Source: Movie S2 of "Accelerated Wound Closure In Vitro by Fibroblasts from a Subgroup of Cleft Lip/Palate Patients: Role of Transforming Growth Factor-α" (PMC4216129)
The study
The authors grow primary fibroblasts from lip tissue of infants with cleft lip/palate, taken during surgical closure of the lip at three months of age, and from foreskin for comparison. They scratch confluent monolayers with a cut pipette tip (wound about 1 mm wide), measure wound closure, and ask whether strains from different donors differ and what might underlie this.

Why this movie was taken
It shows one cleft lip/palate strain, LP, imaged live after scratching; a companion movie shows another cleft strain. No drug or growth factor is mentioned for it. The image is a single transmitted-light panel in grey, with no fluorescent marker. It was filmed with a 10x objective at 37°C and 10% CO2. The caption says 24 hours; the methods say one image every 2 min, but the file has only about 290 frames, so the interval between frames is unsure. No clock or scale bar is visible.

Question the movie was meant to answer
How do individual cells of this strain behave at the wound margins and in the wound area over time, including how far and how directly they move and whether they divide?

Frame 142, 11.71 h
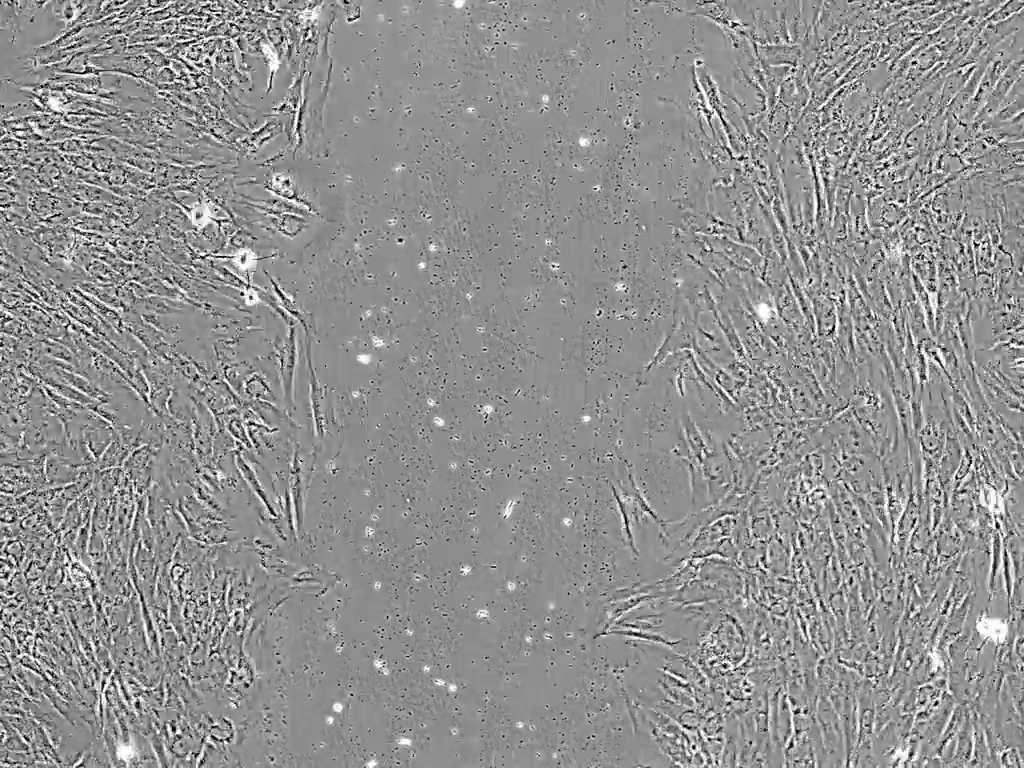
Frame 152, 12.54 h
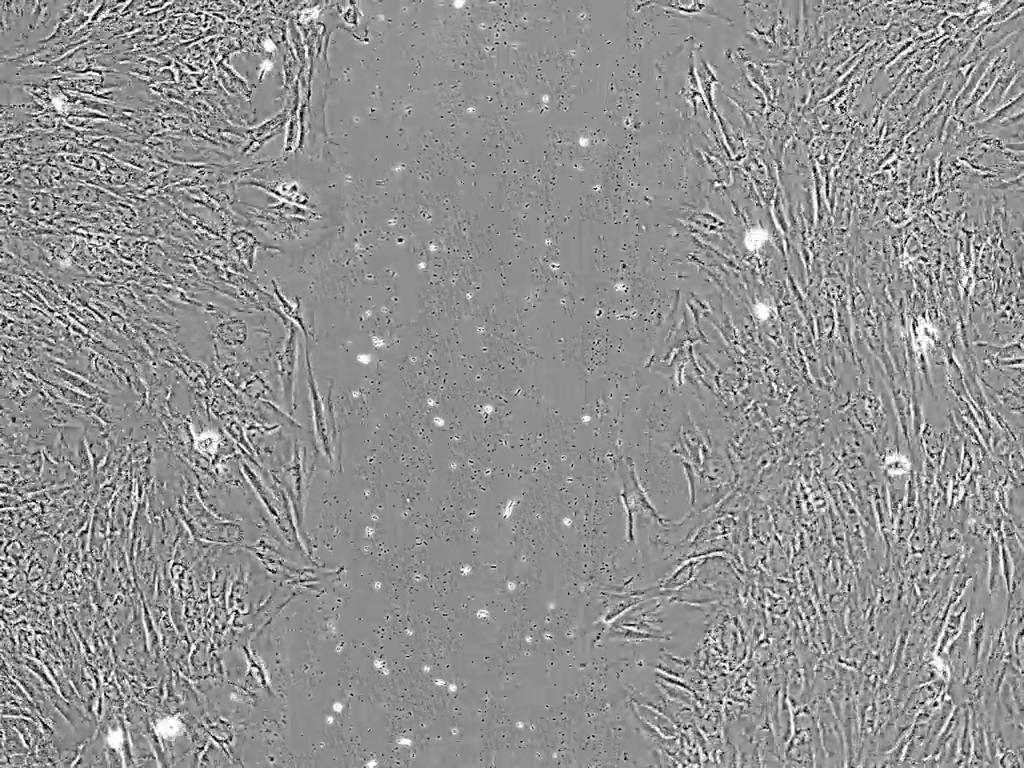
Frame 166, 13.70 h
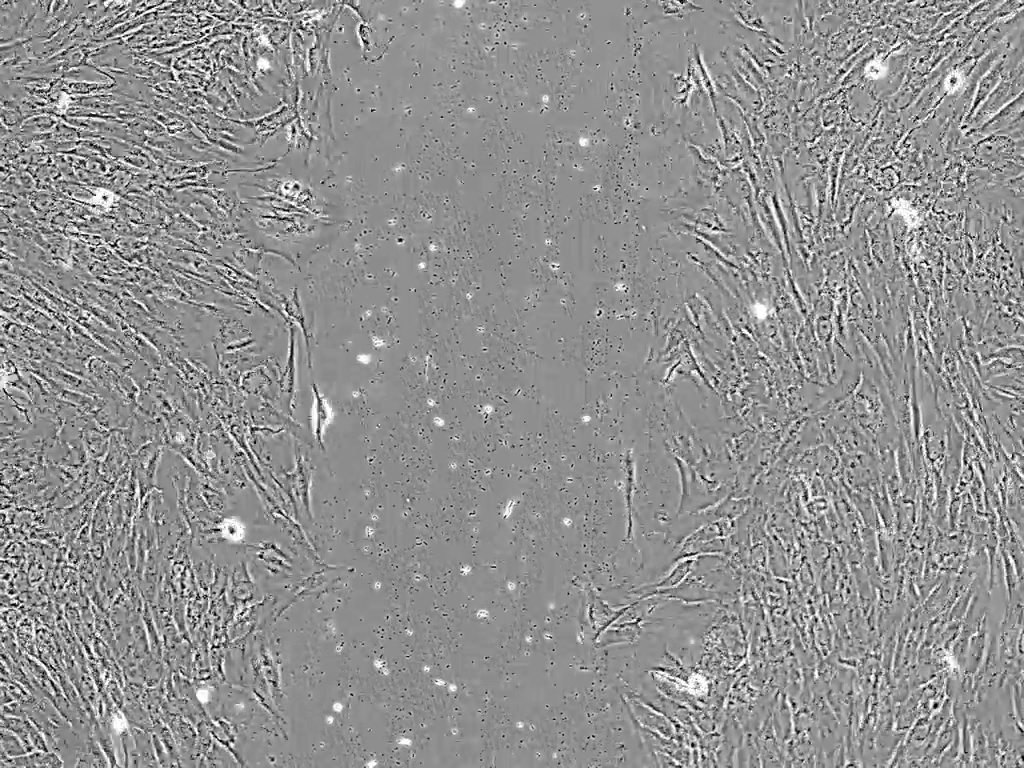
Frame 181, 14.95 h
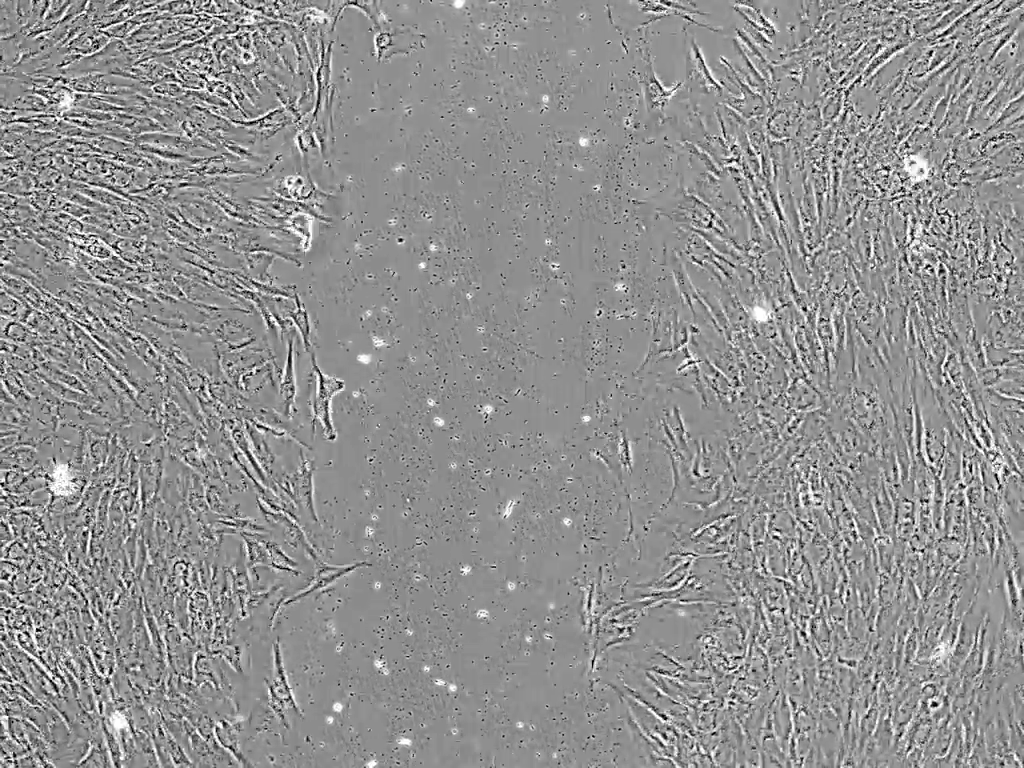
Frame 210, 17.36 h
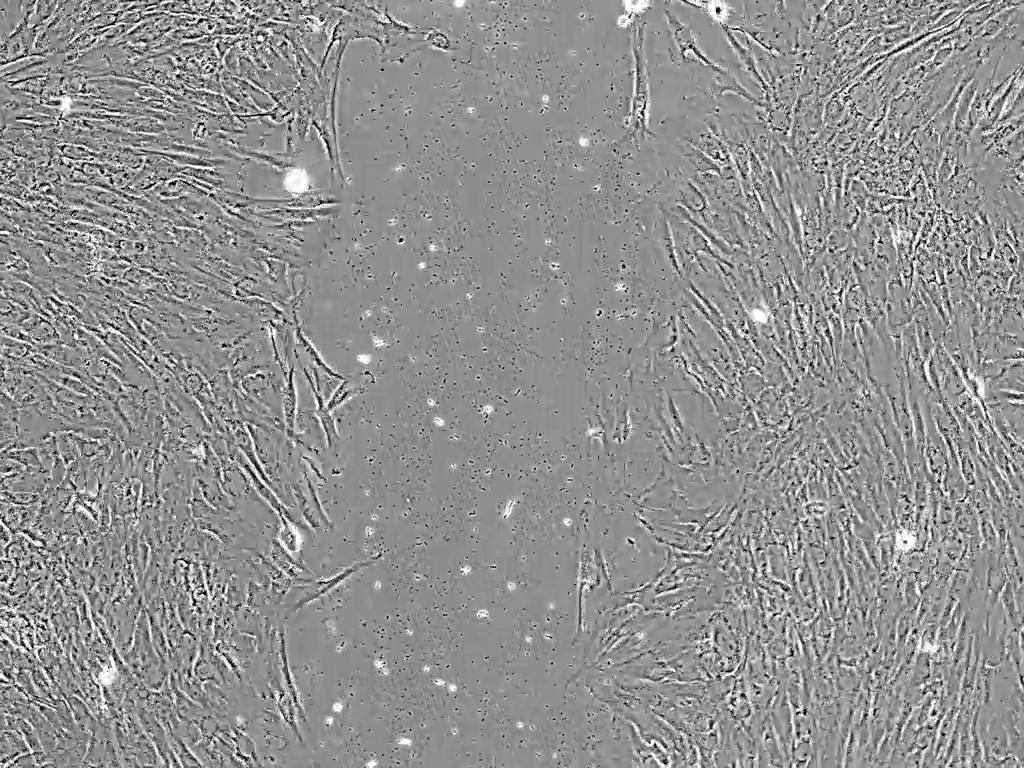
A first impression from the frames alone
Right border settles on a nearly straight line parallel to the original edge and stays there while the gap is still open. Frames: the low-right leaders reach their most inward position by about 11.7 h. Cells higher on that side then fill in to the same distance from the starting edge. From about 17 h to 24 h, slender cells lying end to end along the wound axis hold this line with almost no further inward gain, although free space remains ahead and cells behind keep dividing. The line slants as the original scratch edge did. This looks like pinning rather than uniformly slow migration. Inference: a substrate boundary or groove left by the tip, a change in residual matrix, or a tensile row of edge-parallel cells could stop the front. The notes report weak direction, but not a stall at a reproducible distance. The position is judged by eye.

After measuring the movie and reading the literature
One wound edge halts at a dish-mark boundary
In one film, most of one side of a scratched fibroblast layer (19 of 24 stretches) moved about 130 pixels into the gap and then held a straight line with open space ahead, and that line coincides with the edge of a stripe of marks already on the dish, though whether the marks stop the cells is untested.

Fibroblasts closing a scratch usually advance raggedly. The left border of this film does so, as do both borders of the companion XB film. The right border of the LP film behaves differently.

It advances unevenly until about 14 h, when leaders near y~600 stop about 125 px from the original edge. Neighbours then come up to the same distance, partly by spreading sideways along it (map). Of 24 stretches, 20 reach and hold 115 px, and 19 of those never pass 150 px for a sustained time; 4 never arrive. At the end 21 of 24 lie within 15 px of the median (130 px), against 9 of 24 on the left border. Open space remains ahead. Stretches already there at 17 h gained 5 px; those behind gained 35 px, so the culture had not generally slowed. Border cells turn parallel to the wound axis. The first reader was right about the line and its tilt, but it is largely complete only from about 21 h and does not cover the full length.

Why there? No available test shows cause. Relief, matrix and tension were not measured, and a check of whether the border follows local bends of the dot edge gave no support. What is seen is a coincidence: before cells arrive, the bare gap shows fixed dark dots in rows tilted like the wound, and the steepest fall in dot density is at 128 px, where the border rests (modal bin 124-132 px). The fall stays at 128-134 px over four thresholds and three windows. A random match this close has probability 0.04-0.07, for a match noticed afterwards.

I favour, at about 55%, a boundary in the scraped surface that stops cells and steers them along it. A self-made tensile row is the main rival. Against my reading: it is one border of four filmed; XB lacks the dots but is also another strain; slowing after arrival also appears, more weakly, on the left border; a protrusion and one cell lie past the line; and most scratch micrographs in Figs 4 and 6 have ragged borders.

The parts of the paper I read report no stall; Fig 1B has one straight-sided example without comment. Tip grooves parallel to a scratch are published, but were judged no impediment (PMC6718675). This is a possible technical warning rather than established biology. Profilometry and fibronectin staining of the line, and a barrier-gap control, would settle it.

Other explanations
1. Self-organised edge: spindle cells parallel to the edge form a tensile or contact-inhibited row that blocks followers. For: the row is real and the line fills sideways (a check map). Against: the first leaders stopped at the same distance before a full row existed; the left border's front cells are also near-parallel (81-83°) yet only 9 of 24 stretches share a position; no reason to match the dots. Tension is untested. About 25%.
2. Chance straightness, with laggards catching up to leaders that paused. For: arrival is spread over 9-22 h, many stretches are followed only 2-4 h after arrival, and slowing after arrival is partly selection (left 7 of 9). Against: 21 vs 9 of 24 stretches aligned. About 13%.
3. General slowing: against, since lagging stretches gained 35 px and the left median rose from 86 to 124 px after 17 h. About 5%.
4. Imaging or segmentation artefact: against, since drift is 0.2 px or less, the end position is stable, and cells are seen by eye on the line. About 2%.

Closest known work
Nearest: PMC6718675 (passages opened). AFM shows pipette-tip scratches raise dish relief from 40 to 160 nm, with grooves parallel to the scratch. Same: tip-made, scratch-parallel surface features. Differs: it judged them no impediment, since closure after scratching was comparable between methods and faster than cell exclusion; no arrested border was in the passages read. What is left as new: one border held at a fixed line inside the wound, coinciding with a mark boundary.
PMC12731330 (passages opened): scratching may damage or remove matrix; same general caveat, no arrested front in what was read.
PMC521074 and PMC10514857: keyword passages opened; nothing on arrest.
PMC10709656, PMC2995739 (search openings only): fibroblast contact guidance on engineered grooves; not a scratch assay.
No report of an arrested scratch front found (titles and abstracts only).

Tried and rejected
First front tracer (outermost gap run per row) mistook bare pockets behind leaders for the border and gave false retreat after 20 h; replaced by the opened, connected gap. XB fronts are partly lost after about 15 h where cells bridge the gap, so XB rests on checks. XB drift could not be estimated. Border against local bends of the dot edge: no positive relation. Left border against dots: no match; dots rise at 160-190 px while fronts scatter. Slowing after arrival is not specific: the left border shows a weaker version.

